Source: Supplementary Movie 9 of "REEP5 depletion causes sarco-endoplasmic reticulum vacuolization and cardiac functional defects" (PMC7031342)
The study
REEP5 is a protein of the sarco-endoplasmic reticulum, the internal membrane network that handles calcium in muscle cells. The authors reduce or remove it in cultured mouse heart muscle cells, in mice and in zebrafish embryos, and examine the cells and hearts.

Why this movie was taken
It belongs to the examination of a germline zebrafish line in which the reep5 gene was edited with CRISPR/Cas9. The embryo filmed is a homozygous reep5 mutant; the line was bred so that embryos also lack maternally supplied reep5 mRNA. No morpholino or drug is mentioned for this movie. It is a single-panel bright-field view of the heart region of one living embryo, with no fluorescent marker; colours are only those of transmitted light. The heart has two chambers, an atrium and a ventricle, which are not labelled in the frames. Scale bar 20 µm. No clock is printed, and the frame interval and the embryo's age are not stated for this movie. No control is shown alongside.

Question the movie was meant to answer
How are the heart chambers arranged, and how do the atrium and ventricle beat relative to each other, in an embryo with this mutation?

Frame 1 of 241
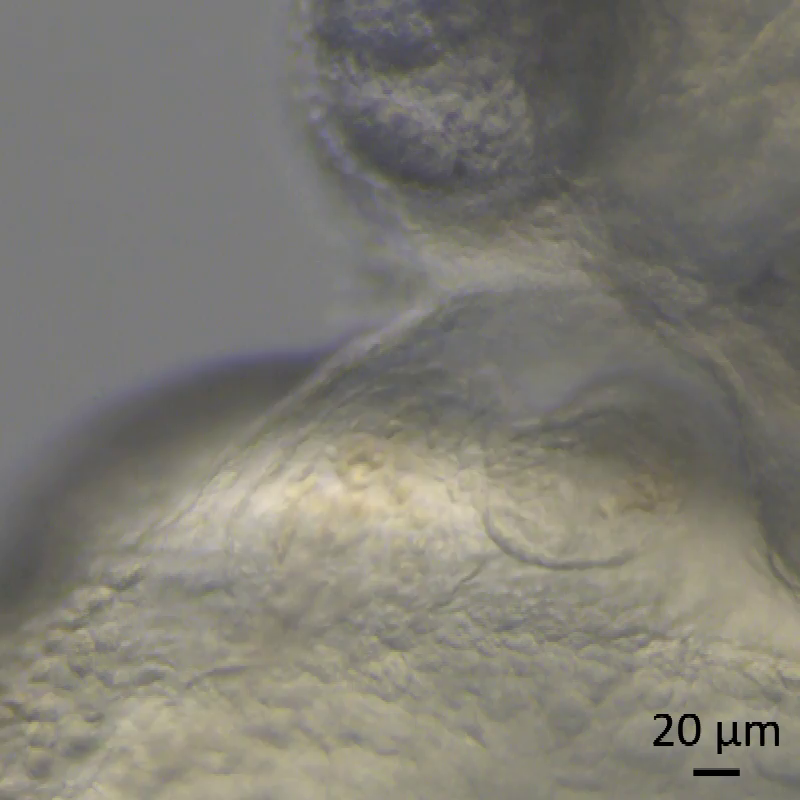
The heart of this embryo sits in the pericardial cavity, between the head, with what is probably the edge of the pigmented eye, and the large yolk. In a normal zebrafish embryo, pacemaker cells at the inflow start each beat. The impulse crosses the atrium, slows at the atrioventricular canal, then sweeps the ventricle, so the chambers contract in turn, one beat each. By about two days, looping has brought them side by side. In each cardiomyocyte, excitation releases calcium from the sarcoplasmic reticulum, and SERCA pumps it back so the cell relaxes. REEP5 helps shape that membrane network, so its loss could weaken contraction or disturb rhythm and conduction; with maternal mRNA also absent, early supply cannot mask the defect. The movie tests whether looping and atrium-to-ventricle coupling survive.

Here the heart lies under a clear, fluid-filled pericardial space. A smoothly curved wall bounds one rounded part of it, and tawny patches in two neighbouring areas are probably pooled blood cells, which would mean blood has formed and reached the heart region. Unstained, thin walls overlap the yolk, so I cannot yet assign atrium and ventricle. One still cannot show beat phase or rhythm, and without a control I cannot call the pericardial space swollen.

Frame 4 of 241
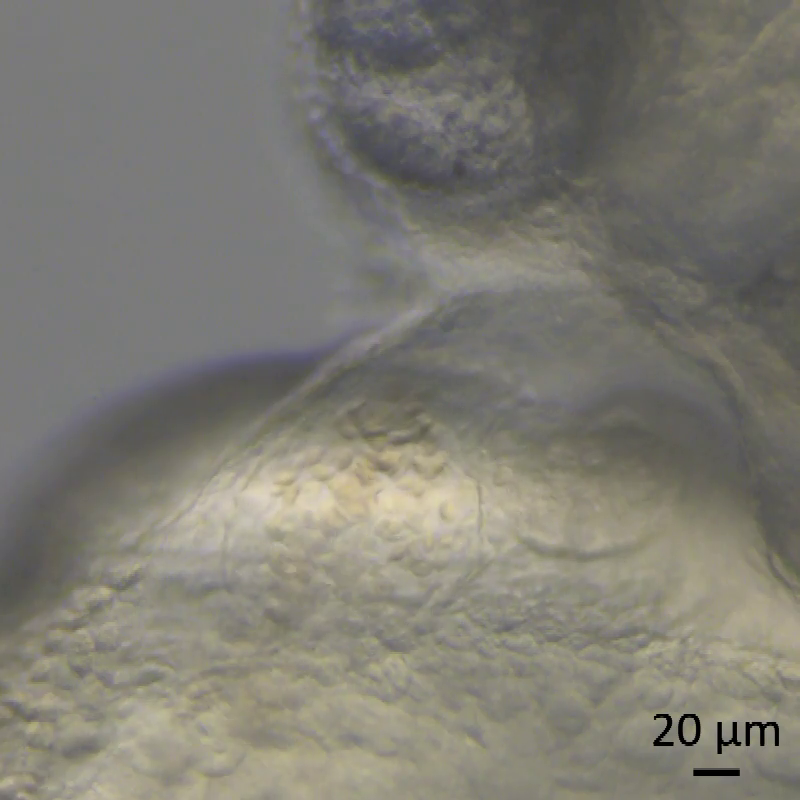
The two chambers are in opposite phases: the chamber nearer the body (the deeper one) is emptying while its neighbour, toward the free edge of the pericardium (the outer one), fills. The deeper chamber's curved wall draws inward as its tawny patch fades, whereas the outer chamber swells toward it and packs with distinct rounded cells. This supports my reading of the patches as blood. Most of the change comes early and then slows, as expected near the end of a contraction.

In the emptying chamber, cardiomyocytes are probably shortening on released calcium; its neighbour's are relaxed enough to be stretched by incoming blood. Either an atrium is pumping into a ventricle, or a ventricle is ejecting while the atrium refills from the veins over the yolk. The outer chamber's thin wall and nearness to the yolk hint at the atrium, but I cannot trace flow between the chambers. The eye lies toward the same free edge, so the view is probably oblique and I cannot say whether the outer chamber is ventral or lateral. Without reep5, this heart still makes a coordinated alternating movement; whether every beat is coupled needs more cycles.

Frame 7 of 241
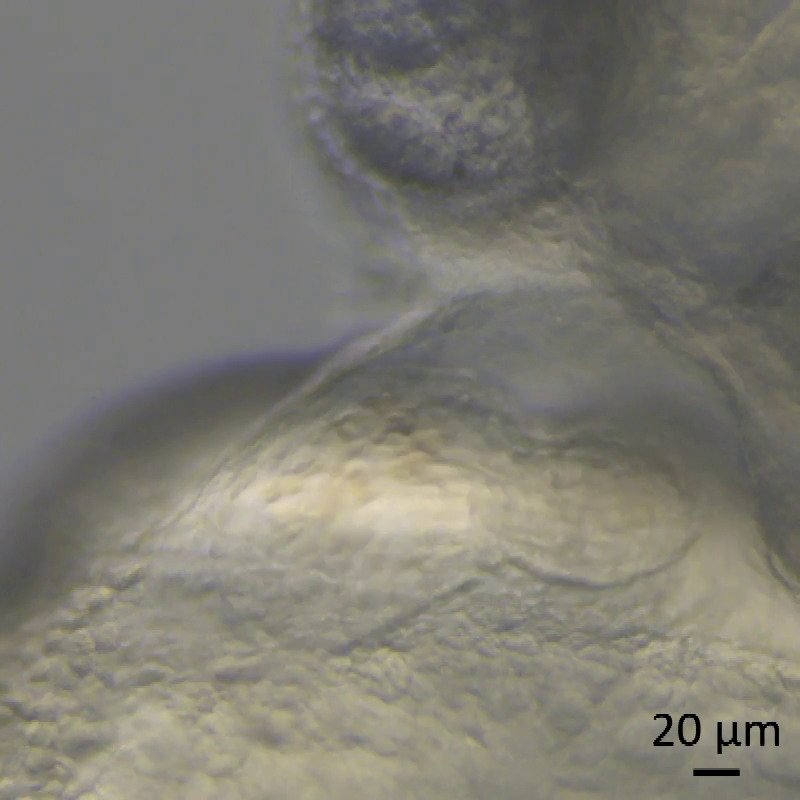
The cycle has reversed: the outer chamber now contracts and the deeper one fills. The outer chamber's lower wall pulls inward into a taut oblique line and its packed blood cells thin out. The deeper chamber's curved wall moves outward and its interior turns tawny. Little happens at first, then most of the change comes at the end, when cells near the junction smear into streaks from fast motion. The wall separating the two bodies of blood is lost from view and their walls meet at a notch, probably the atrioventricular canal letting blood through.

This favours the outer chamber as atrium and the deeper one as ventricle, so the earlier contraction was probably ventricular ejection during atrial refilling. Atrial cardiomyocytes are probably in their calcium-driven contraction, while ventricular cells have relaxed enough to accept blood. I cannot exclude some backflow toward the veins. Without reep5, both chambers still contract and relax in turn; one alternation cannot establish regular coupling.

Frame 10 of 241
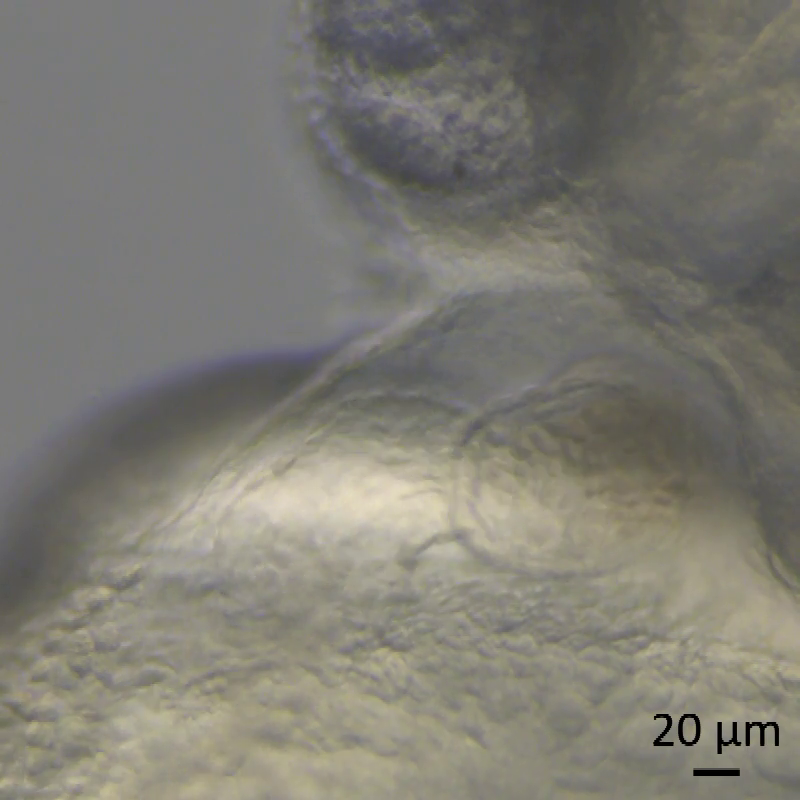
The outer chamber, the probable atrium, finishes contracting, and the deeper chamber, the probable ventricle, fills and is just turning to contraction. The atrium loses nearly all its visible blood, and its long oblique lower wall shortens to a small hook beside the junction, as expected if its cardiomyocytes shorten and draw the wall toward the canal. The ventricle rounds up, bulges headward into the pericardial space and darkens with packed blood cells, most strongly one or two frames before this one. This simultaneous loss and gain strengthens the atrium-to-ventricle reading, although I cannot follow single cells across, and some blood may return to the veins.

Most of the transfer is over within two frames. By this frame the ventricle is still nearly full, but its blood has paled slightly and its lower wall has begun to draw in, so its contraction has probably started, a short delay after the atrium's. Where it faces the atrium, the ventricle now has a double contour that follows its curve; this is probably its own wall seen edge-on, although cushion tissue closing the canal could add to it. Without reep5, this atrium still empties strongly and the ventricle relaxes enough to fill.

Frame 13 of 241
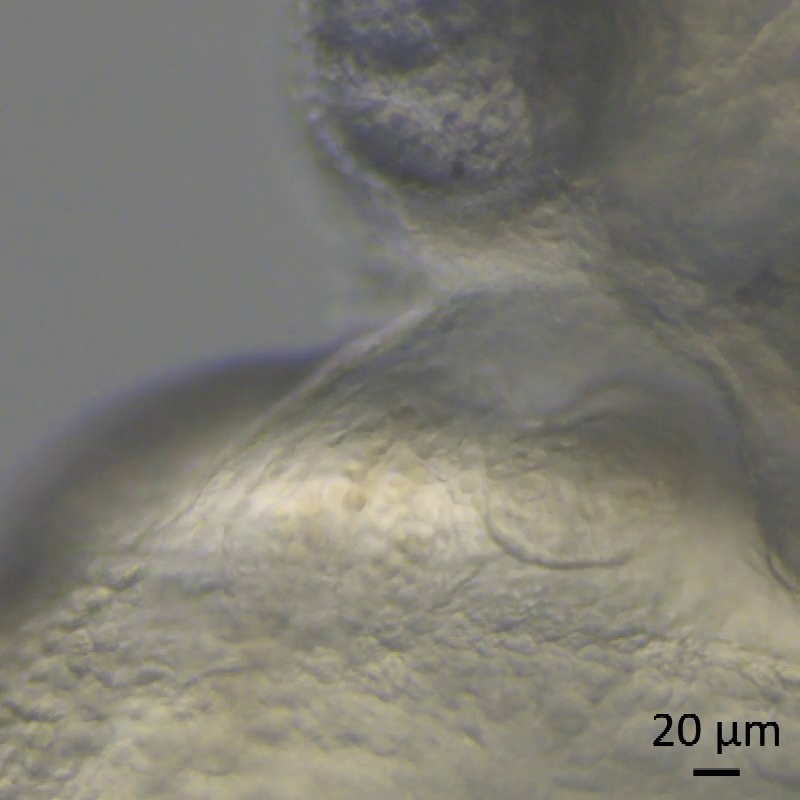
The ventricle now contracts after the atrium's beat, so that impulse was probably conducted across the canal. Its headward bulge sinks and the packed blood inside pales, while its lower wall draws inward into a sharp, tight curve. That wall looks darker and thicker, perhaps from shortening cardiomyocytes, though a shift in focus could do the same. Emptying runs steadily through the interval, and some blood remains, because the ventricle is only about midway through its contraction.

The atrium relaxes at the same time: its hooked lower wall lengthens back into an oblique line, and rounded blood cells reappear, faint at first, then more distinct. They probably arrive from the veins over the yolk, but regurgitation from the ventricle would look similar, because the double contour at the junction blurs as the ventricle contracts and I cannot see whether the canal is shut. In normal zebrafish embryos before valves form, considerable blood flows back from ventricle to atrium (PMC2773122), so some reflux would not by itself be a defect.

The heart is back near its state at frame 1, completing a cycle in about twelve frames. Without reep5, atrium-then-ventricle order holds for this beat; regularity still needs more cycles.

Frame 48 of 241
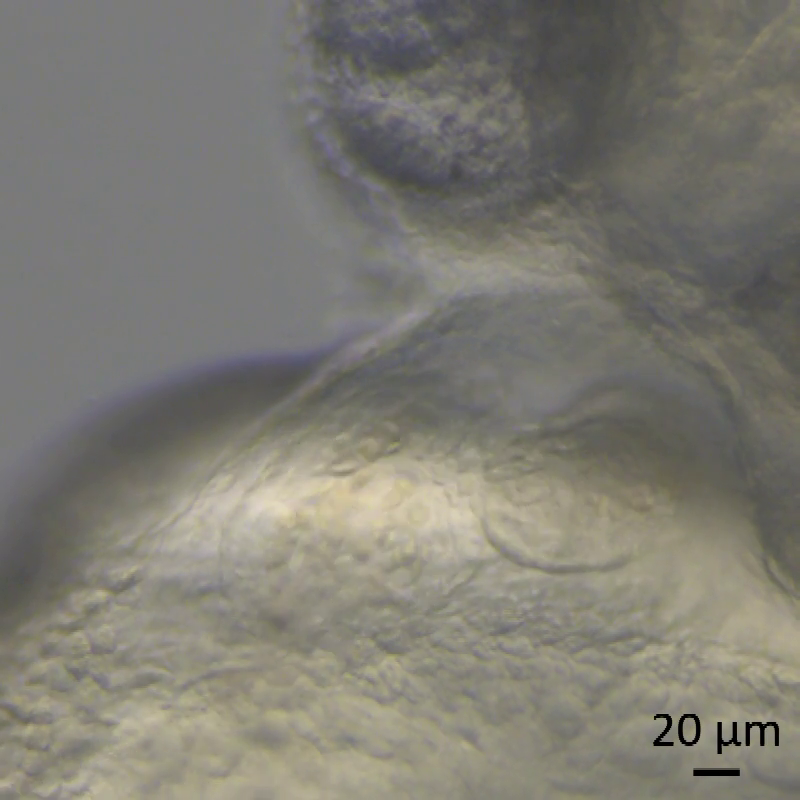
The heart repeats the same coupled beat, with no visible decline in either chamber's stroke. The atrium fills until it is crowded with blood cells while the ventricle shrinks to its smallest. It then empties in about two frames, its lower wall shortening to a hook as blood smears toward the ventricle. The ventricle rounds up, darkens, and contracts while the atrium refills. Three more cycles have passed since frame 13, and the heart is again at that stage: the ventricle is about midway through its contraction, still round and holding blood, and the atrium is about three-quarters refilled.

Ventricular emptying takes more than half the cycle. The atrium regains most of its blood within about three frames and then tops up slowly. Blood transfer between them is brief, consistent with a near-synchronous atrial contraction and a conduction delay before the ventricle responds. Probably, even without reep5, cardiomyocytes still release and clear enough calcium to contract and relax every beat. I see one ventricular contraction per atrial contraction, in adjoining chambers, but subtle weakness or backflow cannot be judged without a control.

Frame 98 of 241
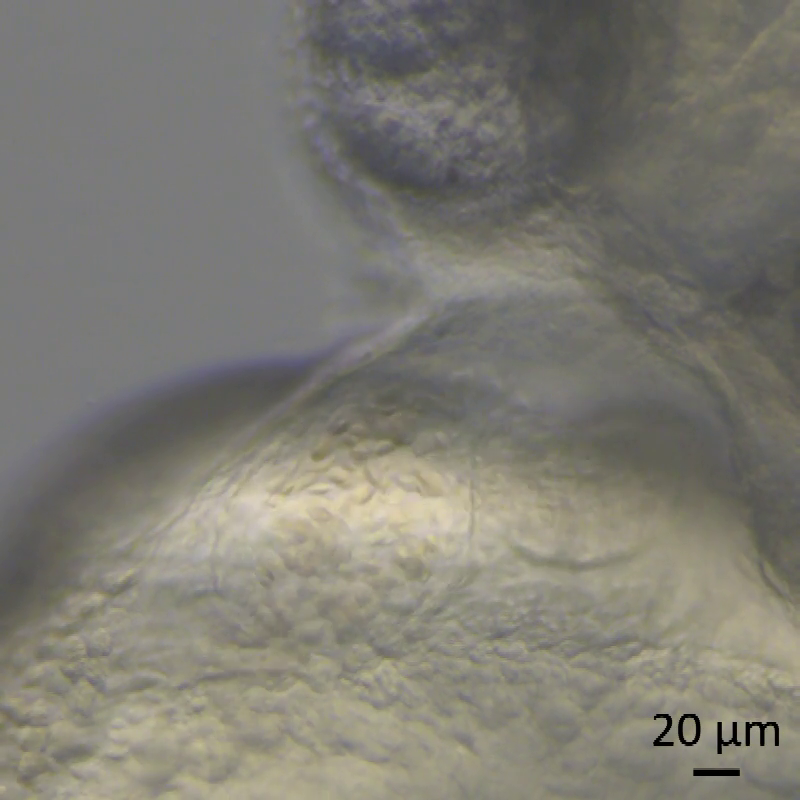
The mutant heart keeps its rhythm and chamber order. The state at frame 48 recurs near frame 95, and each of the four beats between is present, an atrial emptying followed by a ventricular contraction at intervals of about 11.7 frames. Cardiomyocytes without reep5 therefore show no progressive failure or change in rate here.

The atrium now holds many distinct, almost motionless blood cells beside a ventricle at about its smallest, so this is probably the short pause before the next atrial beat. In the cycle just completed, the atrium emptied within about two frames, the ventricle stayed round and full briefly, then contracted more slowly. As the atrium began to relax, a faint tawny patch appeared on its yolk side while the ventricle was still full. That favours venous refilling over regurgitation as the main source of this blood, without excluding some reflux.

The double contour again follows the full ventricle's curve and fades as the ventricle shrinks, which supports ventricular wall seen edge-on.

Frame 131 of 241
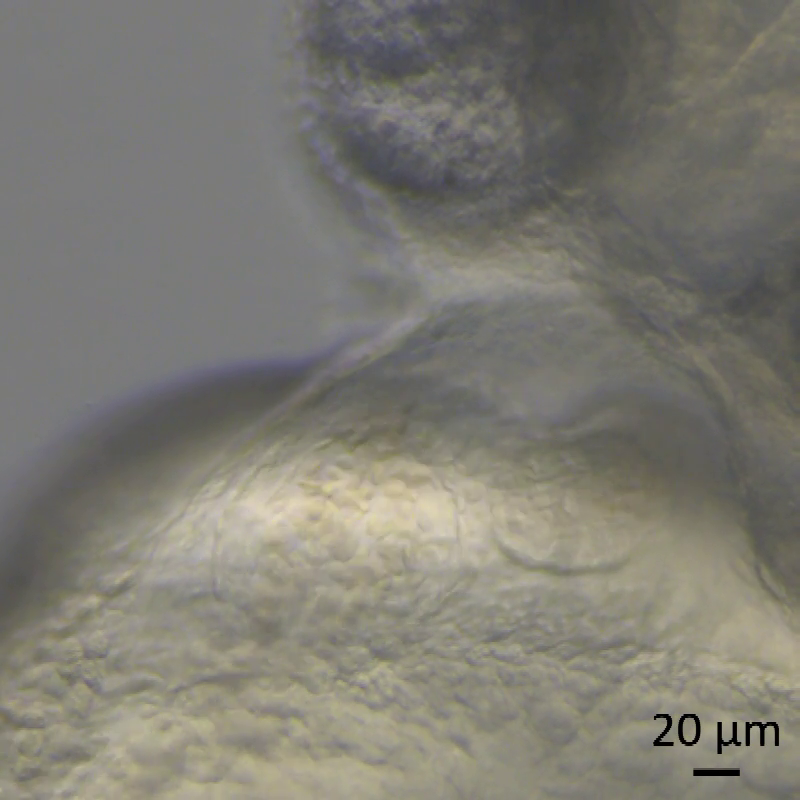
The mutant heart keeps the same one-to-one beat, now with the ventricle late in its contraction and the atrium nearly refilled. About two and three-quarter cycles separate this frame from frame 98, and the phase fits an unchanged period of about twelve frames. Chamber size and stroke look similar too, so cardiomyocytes without reep5 show no visible fatigue or slipping rhythm.

The latest beat adds detail at the canal. A thin line bounds the atrium's packed blood cells at the junction while the ventricle empties. It disappears as the atrium starts to contract and blood moves across, then returns as the atrium refills. This is probably canal tissue or atrial wall folding shut, which would limit backflow, although brief regurgitation could escape this frame rate. Atrial blood reappears while the ventricle is still round, so venous refilling probably begins early in ventricular contraction.

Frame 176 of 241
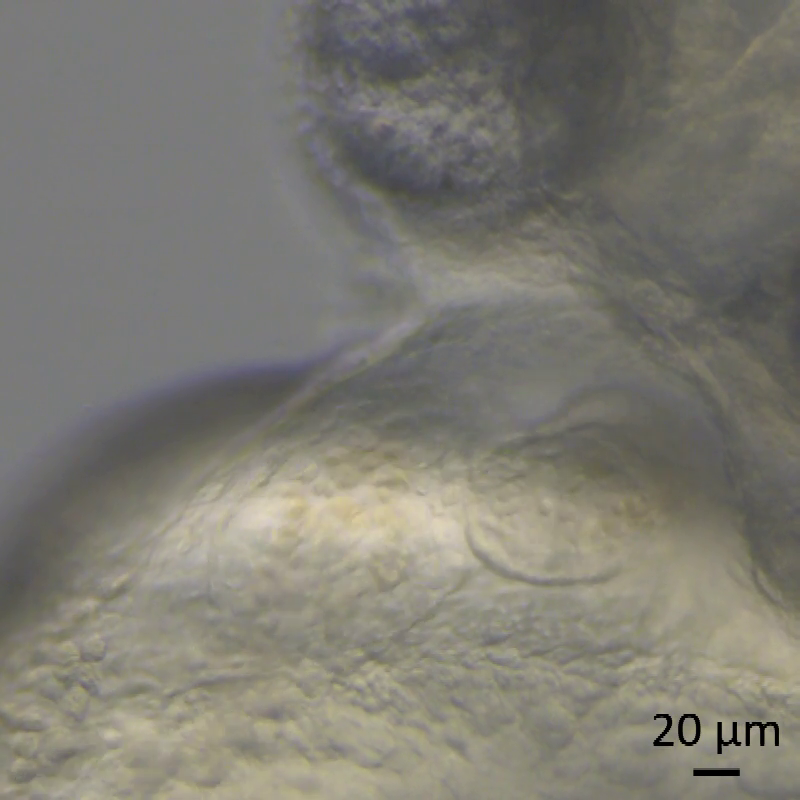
The mutant heart keeps its one-to-one atrium-then-ventricle beat, with chamber arrangement and stroke unchanged after nearly four more cycles. Frame 176 closely matches the state twelve frames earlier: the ventricle is partway through contraction and the atrium is refilling with blood cells. This steadiness suggests that pacemaking, conduction and calcium cycling are not visibly failing without reep5, but it cannot rule out a weaker beat than normal.

The latest beat refines how the ventricle fills. Its lower wall begins to move outward slightly while the atrium is still crowded and the junction line is faint, so ventricular cardiomyocytes probably start relaxing just before atrial contraction. The atrium then drives most of the blood across in about two to three frames. When the ventricle is full, its double-lined wall may show myocardium and endocardium separated by cardiac jelly, though overlapping edges could look the same.

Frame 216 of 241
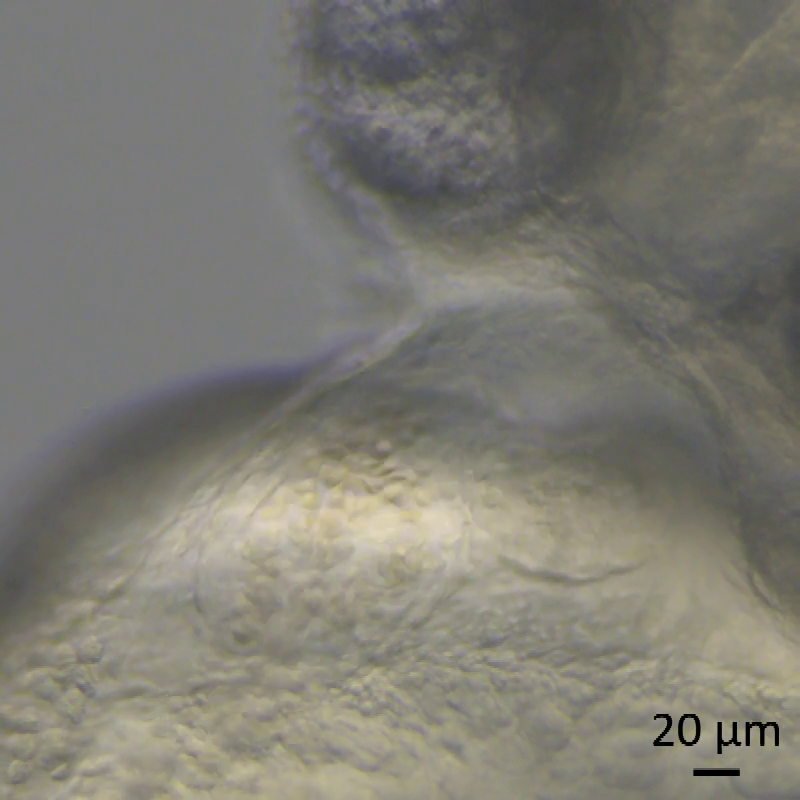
The mutant ventricle has just passed its smallest state and is beginning to relax, while the atrium is refilled and about to beat. The ventricle's lower wall has edged outward over the last two frames, before any blood has crossed, so its cardiomyocytes are probably already letting go. Nearly three and a half further cycles have kept the period of about 11.7 frames. Chamber arrangement and stroke look unchanged, so pacemaking, conduction and calcium cycling show no visible drift without reep5.

The latest beat gives the clearest evidence yet that the two chambers connect. As the atrium empties, its lower wall runs unbroken into the ventricle's, probably marking one edge of the open canal. About two frames later, that stretch is drawn into a short hook meeting the rounded ventricle, as expected from contracting atrial muscle. Blood gathers at the ventricle's deep end, away from the atrium, and stays there longest as the ventricle contracts. That suggests ejection away from the canal, toward an outflow tract I cannot see.

Adjoining chambers and one-to-one coupling therefore persist here, but without a control the heart's strength cannot be called normal.

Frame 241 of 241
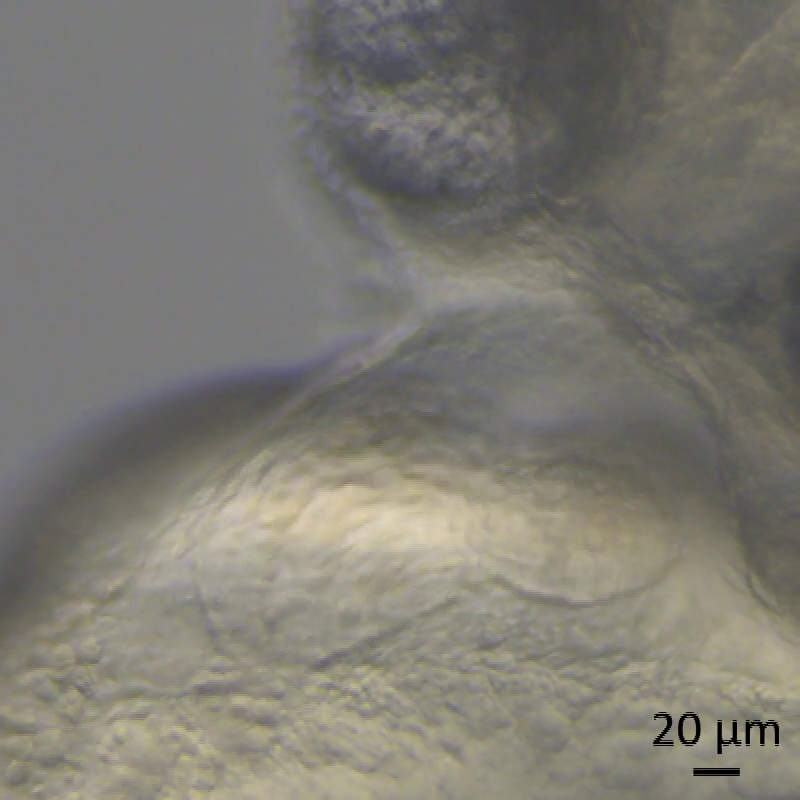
The mutant atrium is contracting and driving blood into the relaxing ventricle, two beats after the last note. Its blood cells blur into streaks pointing across the junction, and the thin line that bounded them two frames ago has gone, as expected of an opening canal. The ventricle's lower wall has already moved outward, so its cardiomyocytes are probably relaxed enough to accept the blood.

This phase closely matches frame 229 but is slightly further on. Counting from the same phase at frame 7, the heart has made twenty beats of 11.7 frames each. Every one has an atrial emptying and a ventricular filling and contraction; intervals vary by no more than the frame rate would produce, and neither chamber's blood swing shows a clear decline.

The probable atrium thus beats first and the ventricle follows one-to-one throughout, with the chambers lying next to each other. Pacemaking, conduction and calcium cycling show no obvious failure without reep5, perhaps because related proteins compensate, as in zebrafish bag3 mutants, whose hearts stay normal while bag2 rises (PMC7605898). Without a control or a measured chamber volume, milder weakness, abnormal rate or slight looping defects remain possible.

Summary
Each beat probably starts with pacemaker cells at the inflow. Excitation spreads through the atrium, is delayed at the atrioventricular canal and then activates the ventricle, as mapped in normal zebrafish embryos (PMC2430899). In each cardiomyocyte, calcium release drives shortening and calcium reuptake allows relaxation. REEP5 normally helps maintain the membrane network handling that calcium (PMC7278519).

In this embryo, the probable atrium, the outer chamber over the yolk, fills with blood cells while the deeper ventricle empties (frames 1–4, 48). The ventricle starts to relax just before the next beat (frame 216). The atrium then contracts, its lower wall drawing into a hook as blood streaks toward the ventricle (frames 7–10). The ventricle is round and fullest around frames 8–9, then contracts as the atrium refills (frame 13). Twenty such beats follow one another through frame 241, about 11.7 frames each, with none skipped and no clear loss of either chamber's blood swing. The kymograph crosses tissue beside the heart and shows only slow sample drift, so it does not test rhythm. Without a frame interval, I cannot give a heart rate.

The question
The movie answers the question partly. It is clearest on coupling: the chambers work in alternation, and one ventricular contraction follows each atrial contraction in all twenty beats. The reep5 morphant in the paper's Movie 3 is described as beating 3:1, and its heart motion contains several periods, unlike the single period here. Frame 241 catches atrial contraction, frame 10 the nearly full ventricle and emptied atrium, frame 176 ventricular contraction with atrial refilling, and frame 98 the emptied ventricle. Arrangement is less certain. Two adjoining chambers meet at a probable canal, but I inferred their identities from wall motion and blood movement. The paper's legend calls this embryo phenotypically normal. From this single, probably oblique view, however, a poorly looped heart lying end to end could look similar. The paper's control movies show 96 hpf embryos with a different view and a much smaller yolk, so they cannot settle normal looping, rate or strength here.

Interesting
First, the atrium empties in about two frames, whereas the ventricle takes about seven, roughly 60% of the cycle. This may be ordinary chamber physiology or slowed ventricular calcium handling. I am fairly sure of the difference, but not its cause. High-speed imaging of a cardiac calcium reporter in mutants and wild-type siblings would test it.

Second, a thin line at the junction appears while the ventricle empties and vanishes just before or as the atrium contracts (around frames 131 and 239–241). It recurs at the same stage of the cycle, from about 0.4 to 0.9 of the way from one atrial beat to the next, so I am confident that it is cyclic. It may be canal tissue folding shut to limit backflow, or simply the edge of the filling atrium; I am less sure that it acts as a valve. Labelled endocardium and tracked blood cells would decide.

Third, the full ventricle has a double contour (frame 10), perhaps myocardium and endocardium separated by cardiac jelly, or simply overlapping edges. My confidence is low. Optical sections with separate markers for each layer would resolve it.

